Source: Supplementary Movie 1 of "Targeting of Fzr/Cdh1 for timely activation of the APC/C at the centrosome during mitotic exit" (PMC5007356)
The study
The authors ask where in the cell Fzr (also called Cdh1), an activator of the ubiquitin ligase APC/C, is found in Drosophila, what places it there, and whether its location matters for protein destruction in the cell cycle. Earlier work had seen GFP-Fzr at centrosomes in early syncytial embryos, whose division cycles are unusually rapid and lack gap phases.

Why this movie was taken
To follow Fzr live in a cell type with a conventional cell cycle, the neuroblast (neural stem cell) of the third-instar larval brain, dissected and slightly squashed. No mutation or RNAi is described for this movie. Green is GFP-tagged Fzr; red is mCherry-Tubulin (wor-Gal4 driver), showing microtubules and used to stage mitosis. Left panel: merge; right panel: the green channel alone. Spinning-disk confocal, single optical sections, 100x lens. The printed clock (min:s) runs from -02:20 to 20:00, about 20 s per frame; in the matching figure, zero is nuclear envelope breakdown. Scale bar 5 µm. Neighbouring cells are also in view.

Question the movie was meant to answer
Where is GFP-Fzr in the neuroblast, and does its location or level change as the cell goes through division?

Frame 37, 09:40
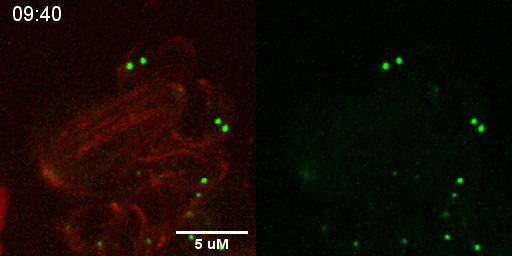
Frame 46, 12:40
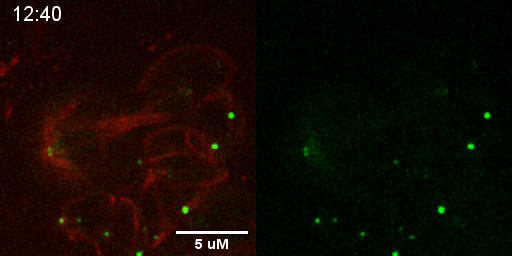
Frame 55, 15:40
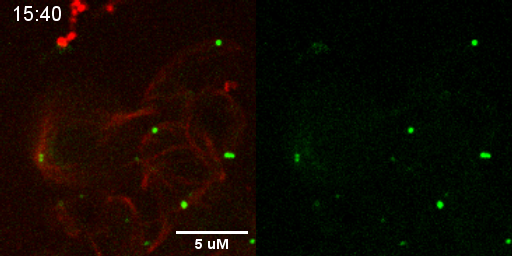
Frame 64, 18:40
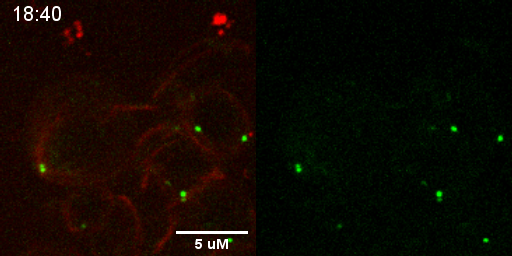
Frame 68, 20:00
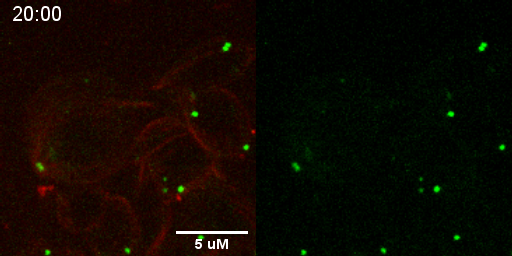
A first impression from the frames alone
A polar cap of Fzr sits beside the retained centrosome as the nucleus re-forms. A haze distinct from the centriolar doublet lies on the inner side of the polar microtubule arc from about 11:20. It stays above the level deeper in the cell and fades slowly. Even nuclear import should fill the nucleus rather than one side. In anaphase the centromeres lead toward the pole and stay polarised there afterward (Rabl arrangement), so this may be Fzr near clustered centromeres or on chromatin still packed at the pole. Since an equatorial Fzr pool existed earlier, a second phase of centromere-linked binding at mitotic exit is conceivable.

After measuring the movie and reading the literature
A second Fzr patch beside the telophase centrosome
In the one fly neural stem cell filmed, the destruction-machinery activator Fzr gathers at the end of division not only on the centrosome but also in a separate small patch 0.6-1 micrometre further in, at what may be the centrosome-facing edge of the new nucleus, and stays there for about nine minutes.

Fzr switches the APC/C to its mitotic-exit and G1 form. The source paper follows its loss from, and return to, the neuroblast centrosome. The first reader saw a further green haze inside the polar microtubule arc in telophase. It is real in the one GFP-Fzr cell available (1 of 1, one plane); nothing in the paper's other movies can repeat it.

With frames aligned on the centriole, green falls and then rises to a second peak further in (144, 83, 41, 31, 41, 44, 30 in 2-pixel steps, frames 48-50). Sixty-four isolated puncta fall smoothly to near background, so this is not centriole blur. The patch is one-sided (36.8 inward, 11.4 outward), hardly correlates with tubulin and keeps an area of about 1.6 square micrometres while its peak moves from 0.7 to 1 micrometre from the centriole. It is clear from 11:00 and still there at 20:00. Run through the same code, its ratio to the deep level is 2.0-2.6; Fzy, AurA and CycB cells give 0.75-1.07, so 0 of 3 controls show it.

Some measurements weaken the reading. In prophase Fzr already forms a halo around both centrosomes (ratio 1.6-1.8), though without a second peak. The dip-and-rise score is low in frames 39-41 and 45-47, and noise in controls reaches 0.8-1.05 against 1.3-1.5 for the patch. Early on the patch overlaps the arc's shoulder, and part of its fade may be bleaching.

Its place and cause are untested, because no DNA, centromere or envelope marker was imaged. It lies on the tubulin-poor side, likely the pole of the reforming nucleus (about 0.6), but pericentriolar or trapped cytoplasmic material remains possible (about 0.3). Packed chromatin could explain the first minutes, yet neuroblast chromatin spreads as the nucleus grows (PMC8491657) and the patch does not. Centromeres are a fair candidate: CID loading in neuroblasts begins about three minutes after anaphase onset (PMC3531500). That is only a match in time, and I could not follow the equatorial Fzr signal to the pole. A polar envelope or pore domain is as likely.

The paper describes centrosomal Fzr only. Its Fig. 2d faintly shows the patch at 17:20, without comment. Its curve subtracts a region near the centrosome, so the patch could enter the measurement; untested. I found no paper describing the patch.

A confirmed, undescribed second Fzr pool in one cell, identity open.

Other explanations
1. Out-of-focus centriole/PSF skirt: rejected by second peak, 64 puncta and one-sidedness. About 0.03.
2. Tubulin bleed-through or Fzr on the polar arc: against it, near-zero correlation and offset; early overlap with the arc shoulder is for it. About 0.05.
3. Pericentriolar or trapped cytoplasmic material (PCM remnant, ER/membrane, vesicles) between centrosome and nucleus: strengthened by the prophase halo; weakened by the late inward shift and by the one-sided dip-then-peak form. Not excluded. About 0.32. PMC8491657 reports a membrane reservoir, but at lateral sealing sites and used up as the nucleus grows.
4. Whole compact chromatin: possible in frames 41-47; later unlikely, since neuroblast chromatin decondenses to fill the growing nucleus (PMC8491657) and the cap area does not grow. Inside the 0.6.
5. Polar envelope/pore domain: nucleoporins return asymmetrically at neuroblast mitotic exit (PMC8491657); which side could not be read from the text. Inside the 0.6.
6. Nuclear import alone: does not predict a lasting one-sided patch with low deep level.

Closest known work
Nearest, opened: PMC5007356 (source): same cell and the return of Fzr to the centriole; the patch is visible in Fig. 2d. New here: that it is a separate pool, with its place, time course and controls.
Opened (passages): PMC3531500, CID loading in telophase/G1 of larval neuroblasts, earlier in stem cell than daughter; no Fzr in the passages read. PMC3093364, CID localisation needs Cyclin A and Rca1, premature APC activation interferes; functional, no Fzr localisation in the passages read. PMC8491657, asymmetric nuclear resealing, nucleoporins and chromatin in neuroblasts; no Fzr in the passages read. PMC7026481, EGFP-Fzr in neural lineages, centrosome-like puncta and late GMCs; no telophase patch in the passages found.
Not read: PMC2592830 (not in open collection); PMC11092853 (title and opening only: centromere clusters about the centrosome axis).

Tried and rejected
Out-of-focus centriole and tubulin bleed-through (rejected). A constant nuclear feature: nucleus is darker than cytoplasm in frames 1-6 (8.7 vs 10.5). A general GFP or accessibility effect: 0 of 3 control movies. Poleward tracking of the equatorial pool: not resolved, left open. Claim that the daughter repeats it: withdrawn, not separable from its centrosome. Ten searches found no report of Fzr/Cdh1 at fly centromeres or nuclear pole; absence from this open collection is not absence from the literature, and the classic embryo Fzr/Fzy papers did not come up.

